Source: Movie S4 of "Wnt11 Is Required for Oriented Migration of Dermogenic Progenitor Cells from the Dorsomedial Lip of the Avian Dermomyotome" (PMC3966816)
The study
The authors electroporate plasmids into the dorsomedial lip (DML) of the dermomyotome, the medial edge of an epithelium in the somite, in chicken embryos in ovo. They interfere with Wnt11, which is expressed in the DML, and follow the labelled cells and the tissues formed later.

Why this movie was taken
It is a Wnt11-interference condition, made with a dominant-negative Wnt11 construct (DN-Wnt11 RCAS); other movies show control EGFP plasmid and Wnt11 RNAi. It shows a 175 µm thick transverse slice of an HH20 embryo, cultured at 37°C, 24 hours after electroporation. Green is EGFP from a co-electroporated reporter, marking transfected cells; it does not report Wnt11 activity. The grey image shows the slice tissue. Single panel, confocal microscope, 10x lens. The methods give one image every 10 min for up to 10 h; the exact length of this movie is not stated. No clock, scale bar or labels are visible in the first and last frames.

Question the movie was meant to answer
When Wnt11 signalling is disturbed in the DML, where are the EGFP-positive cells over the following hours, and do they move, and in which direction?

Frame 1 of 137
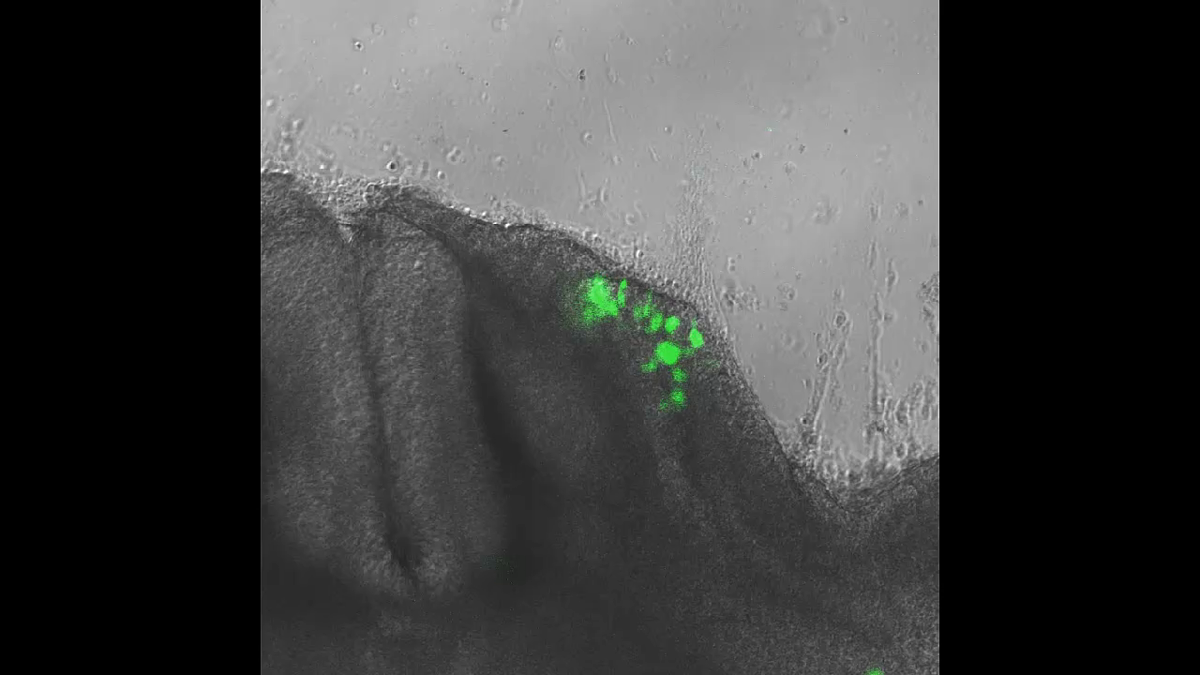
This slice cuts across the trunk: the neural tube surrounds its slit-like lumen, surface ectoderm covers the embryo's back, and the somite lies between them. The somite's dorsal epithelium, the dermomyotome, normally grows at its medial edge, the DML. From other work, DML cells divide and supply both the extending dermomyotome and the myotome, the muscle layer beneath it. Dermomyotome cells can later lose epithelial organisation and form dermal mesenchyme under the ectoderm (PMC4730126). Wnt11, made in the DML, acts largely through non-canonical signalling, which can govern cell polarity and movement, and it helps orient early chick muscle fibres.

Dominant-negative Wnt11 should blunt that signal, testing whether DML descendants keep their place. EGFP marks transfected cells; because the interfering protein is probably secreted, unlabelled neighbours may be affected too.

At 24 hours, labelled cells already extend beyond one compact lip. A dense group sits medially, probably at or near the DML, while separate cells continue laterally beneath the ectoderm and a few lie deeper. One isolated labelled patch lies far ventrolaterally, well outside the dorsal somite, at the limit of the view. Some cells are elongated toward the surface, consistent with retained epithelial shape; others look rounded, perhaps having left the epithelium, dividing or dying. This scatter may reflect earlier movement, but the distant patch suggests that electroporation was not confined to the lip, so one frame cannot establish migration.

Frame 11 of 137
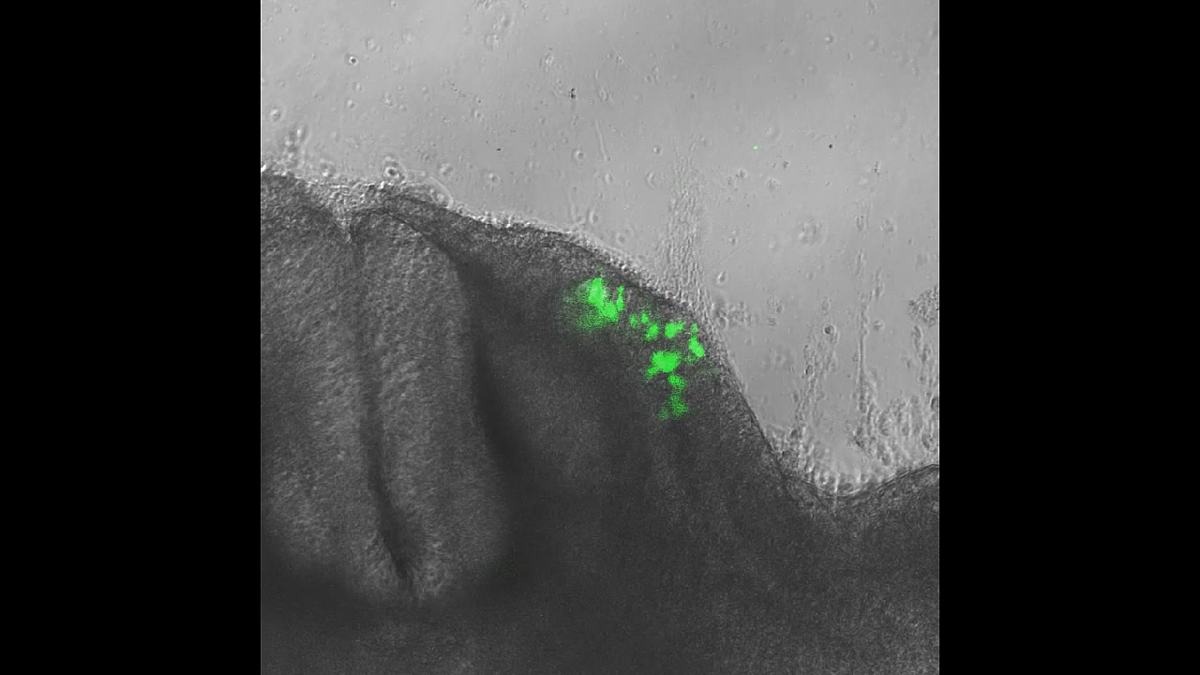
The labelled cells are remodelling their shapes while largely keeping their places, so the somite shows no clear directed migration yet. The large rounded cell in the lateral group becomes broader and irregular, with extensions toward its neighbours. That weakens the idea that it was simply dying, and probably reflects spreading by cortical actin remodelling, or overlapping cells shifting against each other. The most lateral cell, just under the ectoderm, stretches and now has a smaller labelled part on its surface side. This could be a process, a neighbour coming into focus or a division, but no division is resolved.

The lateral and deeper cells shift slightly ventrally while keeping their order, and the flank ectoderm draws inward. Much of this is therefore probably the slice deforming as it settles in culture. The dense medial group stays put, its elongated shapes now more distinct. DN-Wnt11 has not visibly triggered a fresh exit from the probable DML, though without a control an effect cannot be judged.

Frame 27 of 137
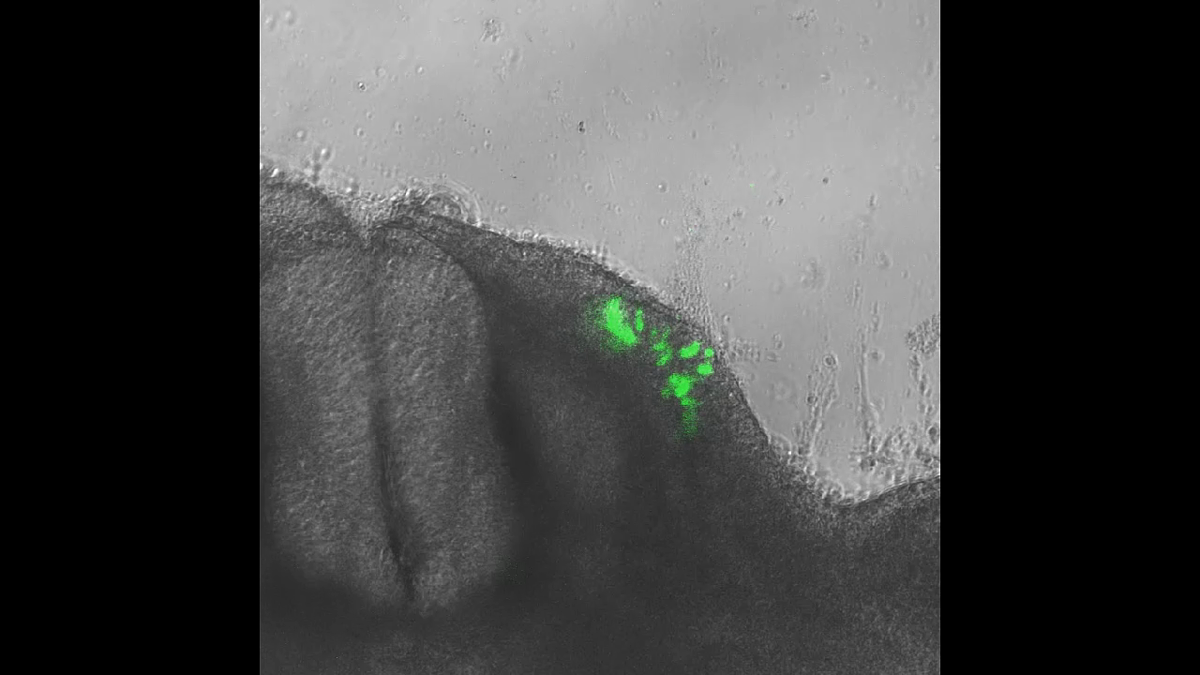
The somite's labelled cells keep rearranging locally, still without directed migration away from the probable DML. The medial group, intermediate cells and deeper cells all shift with the neural tube and ectoderm and keep their order. The medial tissue also moves slightly toward the flank, so the labelled territory narrows a little, which suggests slice deformation more than crawling.

Within that shared motion, the medial cells gather into a denser, curved, elongated band beneath the ectoderm, consistent with epithelial cells packed side by side, though shifting overlap could look the same. The most lateral cell's surface-side part is now a compact body beside the original. This supports two cells, either daughters or neighbours separating, over a simple process, but no mitosis is resolved.

The large irregular cell contracts, so its earlier spreading was not a lasting move outward. The intermediate and deepest cells become fainter and blurred, perhaps sinking out of focus, so their EGFP loss cannot be read as death.

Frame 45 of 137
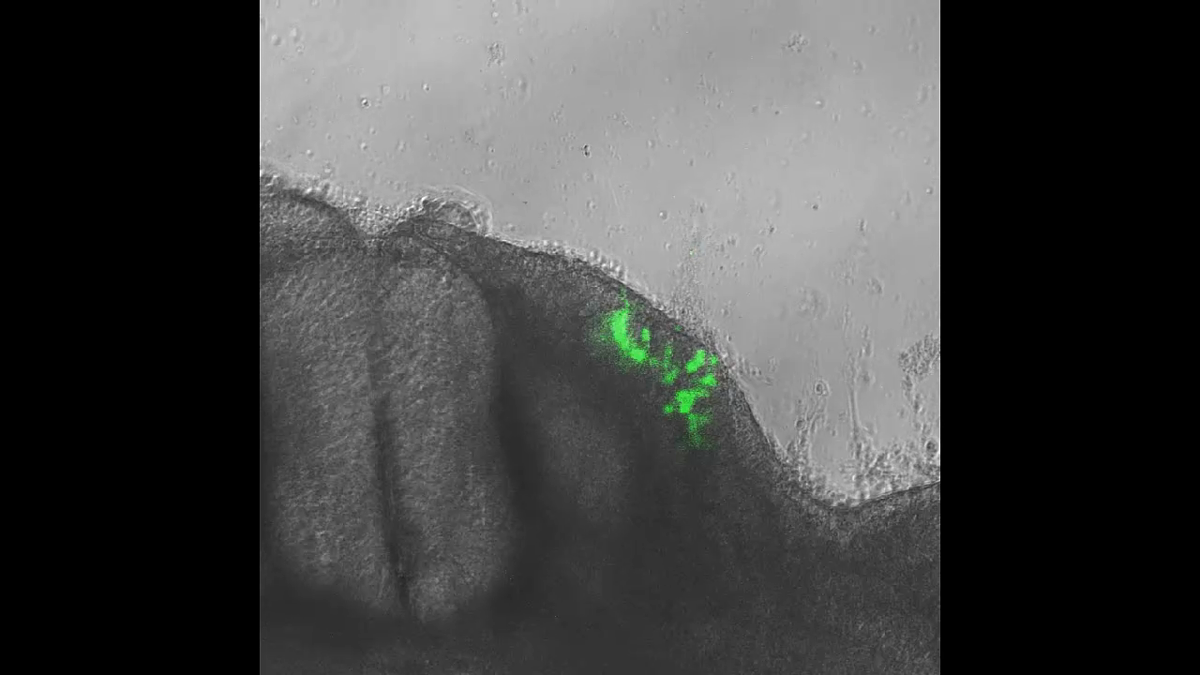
A cell in the medial group, probably at the DML, now extends toward the surface ectoderm: a thin labelled process emerges partway through the interval and lengthens until its tip lies close beneath the ectoderm. The group's body mostly just moves with the neural tube and ectoderm, so this is local outreach rather than migration of the group. In normal dermomyotome the basal side faces the ectoderm, and other work in chick describes filopodia-like protrusions that cross this space and touch the ectoderm (PMC4730126). This may be such a basal process, a first step of a cell leaving the epithelium, or an existing process coming into focus.

The rest of the medial group narrows into a crescent, still consistent with packed epithelial cells. Just lateral to it, a thin upright cell shortens, touches the crescent's lower end for a time, and finishes as a compact body in the crescent's hollow. It has probably lost its columnar shape, by contracting, by rounding toward division or by loosening from its neighbours.

A faint labelled speck also appears beneath the ectoderm farther laterally, perhaps a process tip or cell fragment. The lateral cells keep their order, so DN-Wnt11-treated tissue still shows no collective directed movement.

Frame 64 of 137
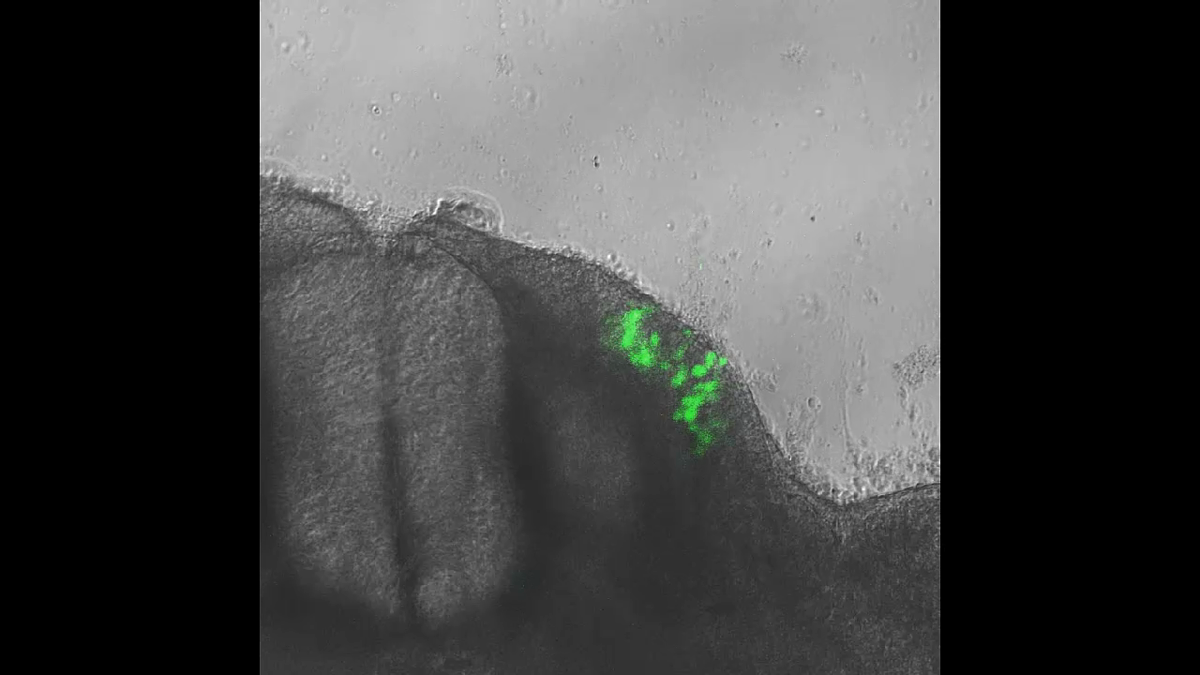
The medial cells withdraw their reach toward the ectoderm, so it was transient and not the start of a cell leaving the probable DML. The thin process is essentially gone by the third new image of the interval, giving it a life of about 40 to 50 minutes if images are 10 minutes apart. The group's surface end then broadens, with a short arm pointing laterally beneath the ectoderm. This could be actin-driven retraction and re-extension, although a tilt out of focus would look similar.

The shortened cell in the hollow of the crescent becomes round and stays there, clear of the group. It does not split or travel in this interval, so rounding alone is what is seen, whether from weakened contacts or preparation for division. The crescent itself becomes less even, with denser upper and lower parts, but no other cell clearly separates.

An intermediate cell becomes more compact and brighter, and the deepest cells regain definition, which supports the earlier focus explanation over death. The faint speck under the ectoderm persists and ends as a weak streak, possibly a process from an intermediate cell.

The labelled cells' small lateral shift matches that of the neural tube and ectoderm. DN-Wnt11-treated tissue thus still shows active cell shape change without directed migration.

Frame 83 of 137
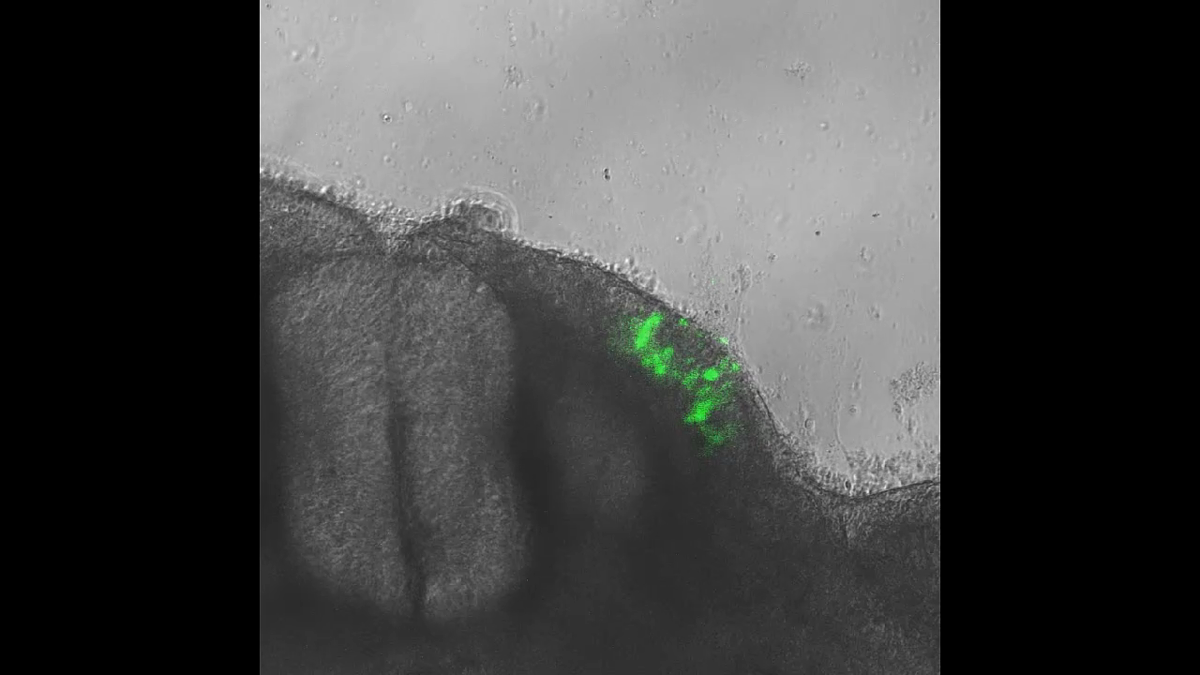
Labelled material now builds up right under the surface ectoderm, or within it, while most of the transfected cells stay in their somite positions. A small spot forms lateral to the surface end of the medial group, medial to the older faint speck, which fades. Later a faint streak farther laterally resolves into a second spot, and both new spots last to the end of the interval. They could be tips of basal processes from dermomyotome cells, fragments, transfected ectoderm cells, or cells entering the subectodermal space where dermis forms. No cell body is seen travelling there, so migration is not shown.

The medial group, probably at the DML, keeps its elongated band and sends out no new long process. The small rounded cell in its hollow meets the lower end of the band and is no longer clearly separate, with no daughters resolved. That favours a change of contacts over a division or an escape from the group.

Laterally, a stretched cell rounds into a compact bright body, perhaps by contracting or preparing to divide, though no division is resolved. The upper part of the large irregular cell's cluster fades, possibly through a change in focus.

The neural tube and outside debris also shift laterally by similar amounts, so part of the movement earlier blamed on slice deformation may be whole-field drift.

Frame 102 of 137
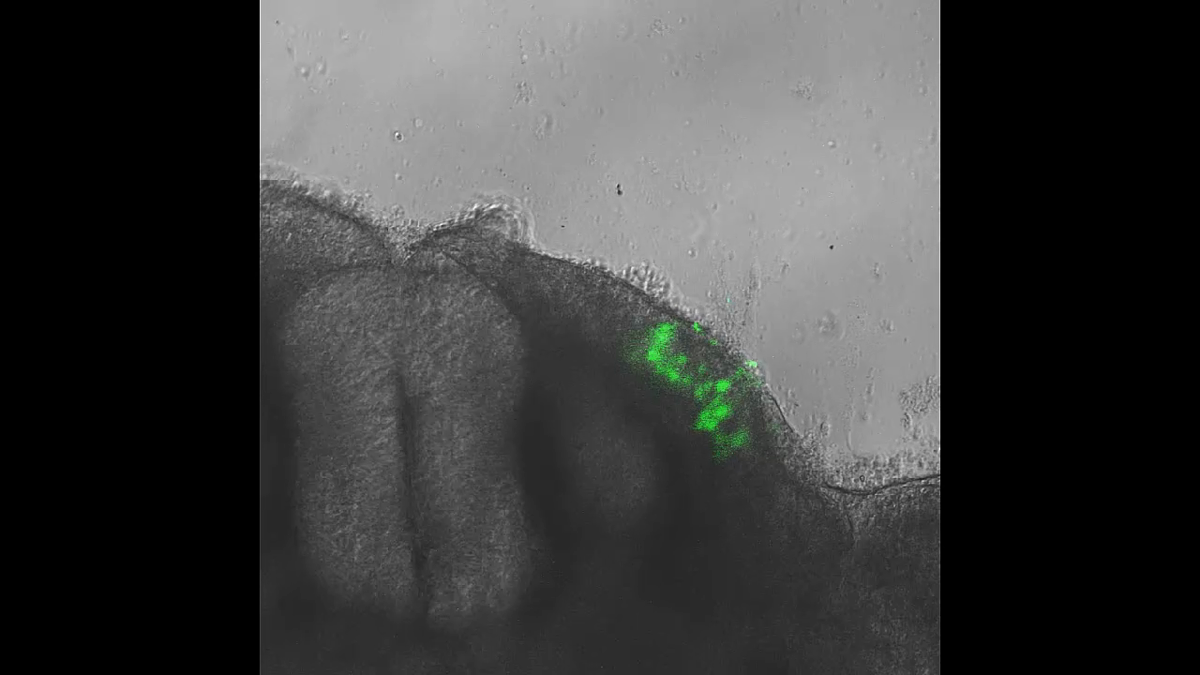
The labelled somite cells still reshape in place, and the clearest independent movement is in one small spot at the ectoderm. The lateral spot slides ventrolaterally along the surface about twice as far as the ectoderm beside it, and ends on or just outside the embryo's outline. That favours a shed cell or fragment, or a transfected ectoderm cell, over a somite cell entering the dermal space, which would lie beneath the ectoderm. However, a faint labelled strand now runs from the compact lateral cell toward this spot, so a moving process tip remains possible. The medial spot simply travels with the ectoderm, and the small speck between the two becomes visible again beneath the surface.

The medial group, probably at the DML, bends from a straighter band into a C opening laterally, with small labelled bodies inside its curve. Its cells may be bending with the epithelium or separating at its lower end, but none moves away.

The large irregular cell's cluster becomes blockier, and the deepest cells sharpen again, arguing against their death. Medial, irregular and deepest cells all shift by nearly the same small amount as the ectoderm above them and keep their spacing, so there is no directed migration and little further compression here.

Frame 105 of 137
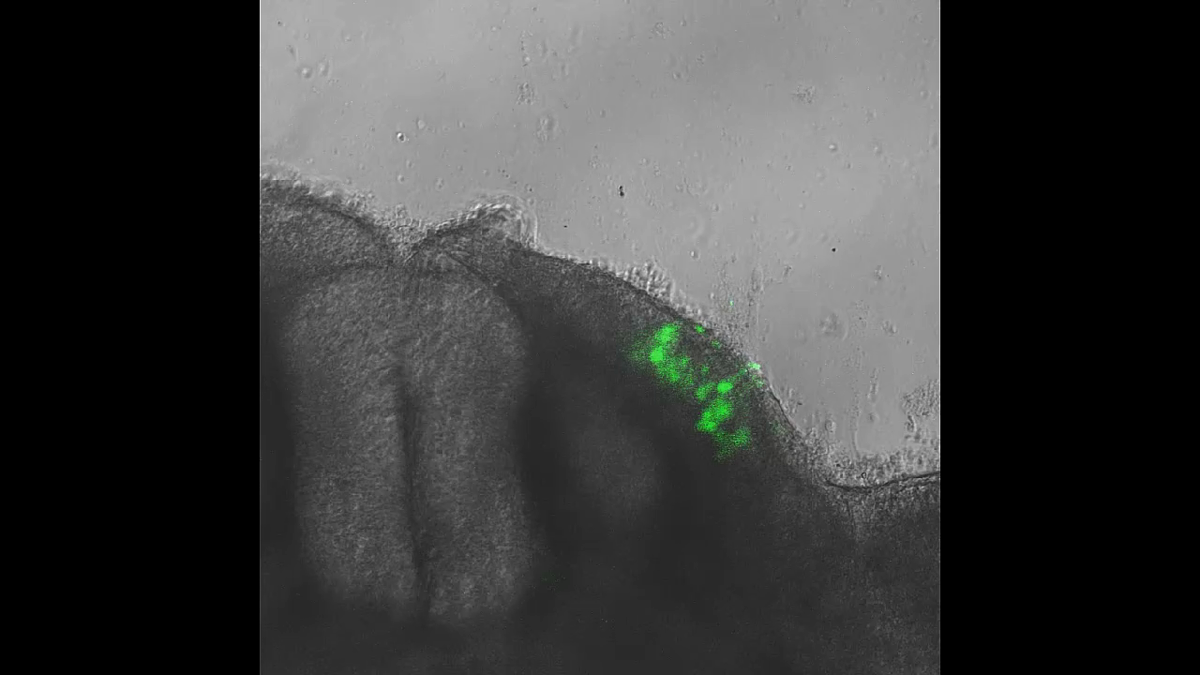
The transfected somite cells essentially hold their places over these few frames. The whole labelled set shifts slightly laterally, but the neural tube, ectoderm and loose debris shift with it, so this is field drift and not migration.

The one local change is in the medial group, probably at the DML. The lower arm of its C fills in and broadens, and the small bodies inside the curve there are now less distinct from it. This weakens the earlier idea that cells were separating at that end. They may be packing back together, or a small focus change may be blending their outlines. A compact, brighter body stands out at the bend, perhaps a cell rounding or overlapping cells; no division is resolved.

The lateral and deeper cells keep their order and shapes. The spots at the ectoderm also move only with the field, so the lateral spot's earlier slide has not visibly continued.

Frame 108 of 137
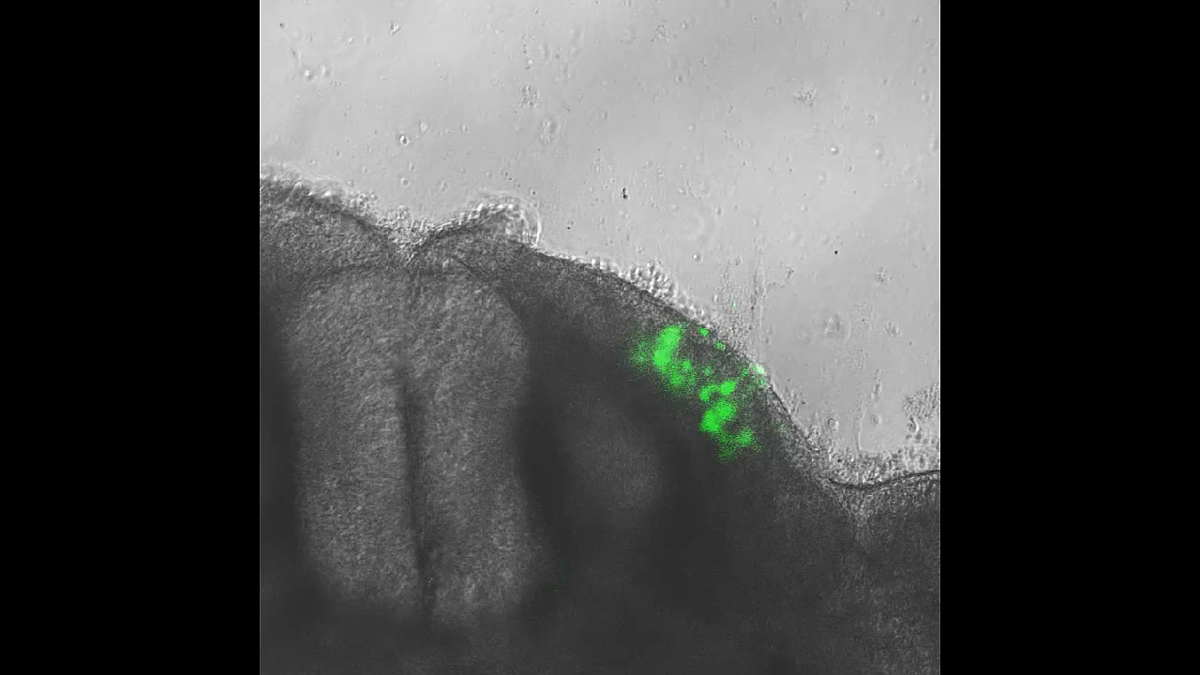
The transfected somite cells still hold their positions, and most of what looks new comes from a brighter image, not from the cells. The whole picture brightens at once, tissue by about a fifth and EGFP by about a third, so labelled areas look larger and their bright parts run together. No cell process would raise the transmitted light and every EGFP-positive cell together.

In the medial group, probably at the DML, the compact body at the bend and the upper arm now look like one thick rod pointing toward the ectoderm. The orientation fits elongated epithelial cells packed side by side, but the apparent merging cannot be read as cells joining. The lower arm brightens about as much as the other cells, and the small bodies inside the curve are still there, so nothing shows that cells left or rejoined that end.

Laterally, a labelled bridge seems to link the compact bright cell with its medial neighbour; this may be brief contact or faint signal raised into view. The deepest cells reach no farther laterally than the shared drift explains. The spots at the ectoderm also move only with that drift. DN-Wnt11-treated tissue therefore still shows no directed migration.

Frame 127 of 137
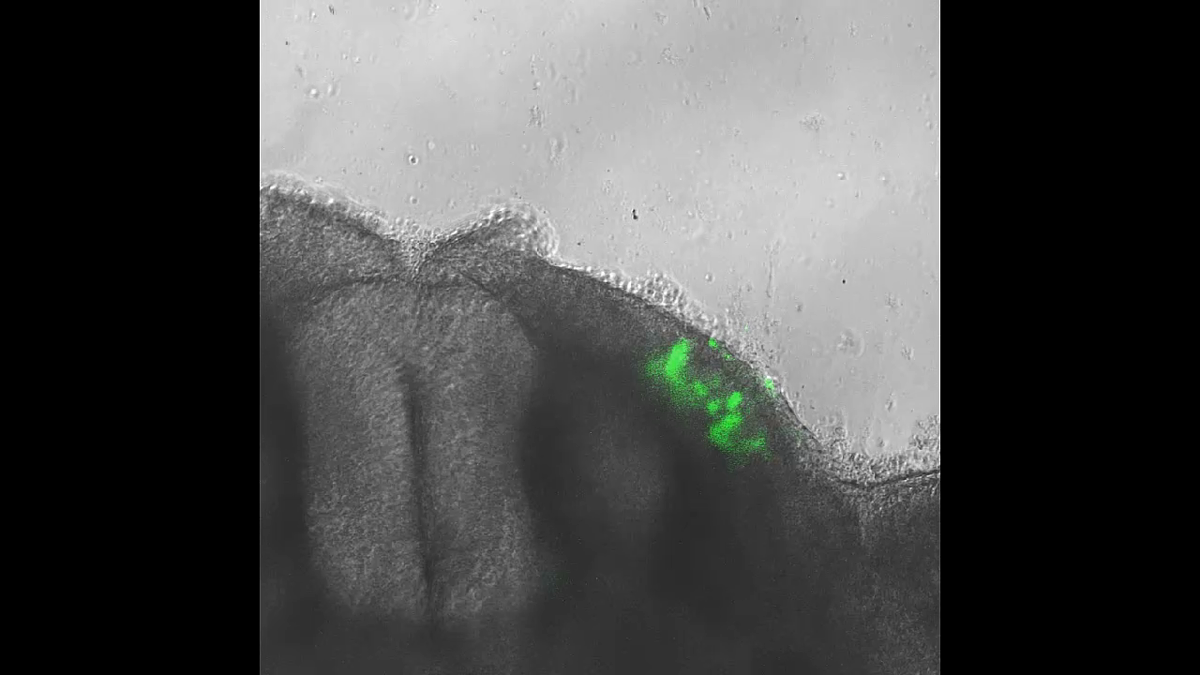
The transfected somite cells still rearrange locally without travelling. Early in the interval the stretched lateral cell and its medial neighbour come apart and stay apart. The medial one is now a small rounded body, while its partner elongates toward the ectoderm. They are probably neighbours whose adhesion or packing changed, as no mitosis is resolved.

The medial group, probably at the DML, keeps its rod pointing toward the ectoderm, which is consistent with retained epithelial shape. Its lower arm dims while one small body there becomes more distinct, but nothing leaves the group.

The dorsal neural tube, the overlying ectoderm and the medial cells sink ventrally about twice as far as the deepest cells, while the flank fold does not descend at all, so the labelled territory shortens by slice deformation. The medial ectodermal spot travels with the surface. The lateral spot merges with a small labelled body beside it into one streak along the ectoderm, which could be fragments coming together or one cell's parts lining up. Neither gives evidence of entry into the dermal space. DN-Wnt11-treated cells thus remain active in shape but show no directed migration.

